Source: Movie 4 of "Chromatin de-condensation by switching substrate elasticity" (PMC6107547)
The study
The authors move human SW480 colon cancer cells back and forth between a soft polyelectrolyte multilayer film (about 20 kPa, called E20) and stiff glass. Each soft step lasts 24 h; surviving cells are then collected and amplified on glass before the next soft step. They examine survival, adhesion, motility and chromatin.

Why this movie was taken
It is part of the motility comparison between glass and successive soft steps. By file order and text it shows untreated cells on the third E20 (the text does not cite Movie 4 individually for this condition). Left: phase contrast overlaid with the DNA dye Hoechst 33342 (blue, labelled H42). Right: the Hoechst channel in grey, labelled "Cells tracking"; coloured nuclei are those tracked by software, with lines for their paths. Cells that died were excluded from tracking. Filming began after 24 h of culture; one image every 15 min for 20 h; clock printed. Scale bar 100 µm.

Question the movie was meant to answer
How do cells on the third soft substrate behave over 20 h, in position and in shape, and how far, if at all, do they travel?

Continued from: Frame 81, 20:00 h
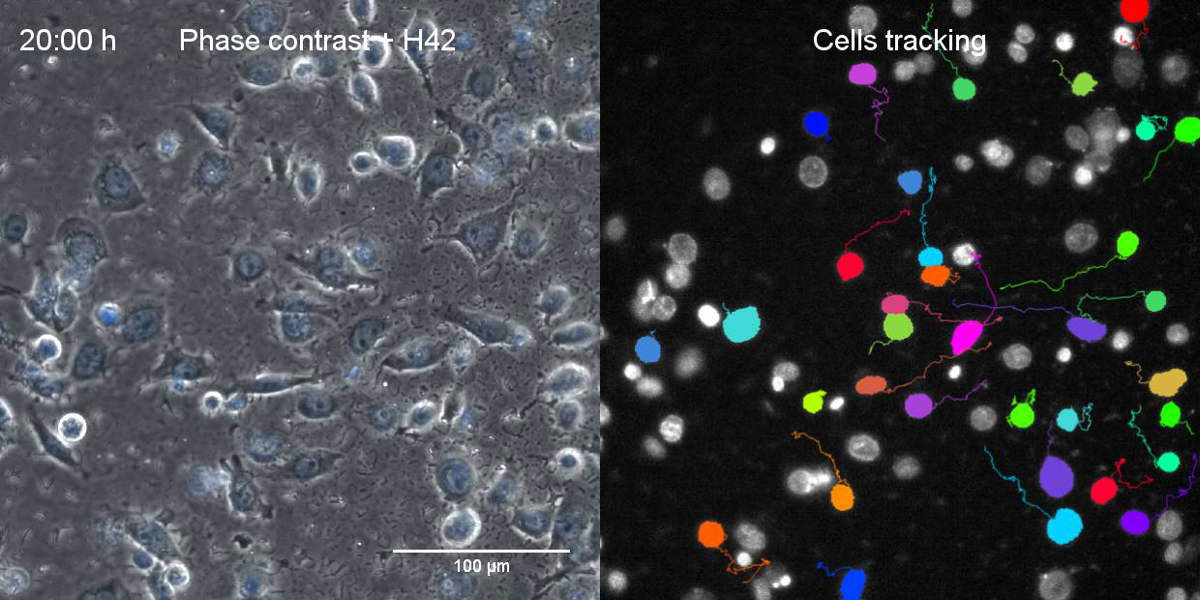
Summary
SW480 cells on this third soft film repeatedly adhere, polarise, release and contract, probably by balancing integrin adhesion against actomyosin tension. At 00:00 h most cells are rounded, with a minority of long spindles. By 03:45–05:45 h some travel slowly on their own headings. The central spindle extends its front, then its nucleus advances while its tail lags, and compact neighbours move the opposite way. Runs alternate with stalls: the farthest mover, active until about 11:30 h, then nearly stops. Shape changes go both ways: round cells flatten (around 02:00 and 09:00 h), and spindles collapse into compact cells (16:00–16:30 h, and by 19:00 h). Abrupt nuclear jumps during collapse fit adhesion release followed by contraction. Many cells look flatter by 20:00 h than at the start. A few nuclei condense or shrink in cells that are probably dying. Two cells show mitotic chromatin, one near the lower margin (07:30–08:15 h) and one in the centre (11:15–12:00 h); each then flattens with a single broad nucleus and no separated daughters.

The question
The cells change shape often and travel modestly. Comparing 00:00 with 20:00 h, tracked nuclei end from under 10 to about 77 µm from their starts, with a median near 30 µm, below 4 µm/h net. About a third finish 40 µm or more away, including a counter-moving neighbour at roughly 70 µm, though others hold their place or loop back (05:45, 10:15, 17:30 h). Shape and displacement are only loosely coupled. The movie answers clearly for position and shape in the tracked cells, but only partly for the population: dead cells and many live ones are untracked, and nuclei can move inside cells. In Movie 1 of this study, where cobblestone-like cells sit on a smooth surface that is probably glass, tracked nuclei travel less (median about 7 µm, at most 37 µm). That suggests these survivors move more, but this movie cannot by itself separate softness from film chemistry, selection or cell density.

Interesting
1. Adjacent central cells move apart persistently (05:45–17:30 h): the spindle one way, three compact neighbours the other. This could reflect contact inhibition of locomotion or crowding. The divergence is clear, the cause is a guess. Test: compare headings after contact with those of isolated cells, and perturb Eph or cadherin signalling.

2. Many cells flatten, and tracked nuclei broaden by about 30% in area between 00:00 and 20:00 h. Untracked nuclei broaden too, so the trend is fairly sure, and dye fading cannot explain it. Nuclei in Movie 1 broaden equally, so this is probably slow spreading or cell-cycle growth rather than a response special to the film. Test: measure nuclear volume and DNA content over time on film and glass.

3. Both mitotic cells flatten without resolved daughters (by 10:15 and 15:15 h). Failed cytokinesis or mitotic slippage could raise ploidy. Soft matrix can block abscission in fibroblasts, but not in mesenchymal stem cells (PMC4571092). However, cells in Movie 1 also begin to divide and end with two lobes or nuclei in one cell, so dye and light toxicity, which can disturb mitosis (PMC10620154), or an intrinsic defect is at least as likely. My confidence is moderate that division failed, low on the cause. Test: film H2B and membrane reporters without Hoechst on film and glass, and measure DNA content.

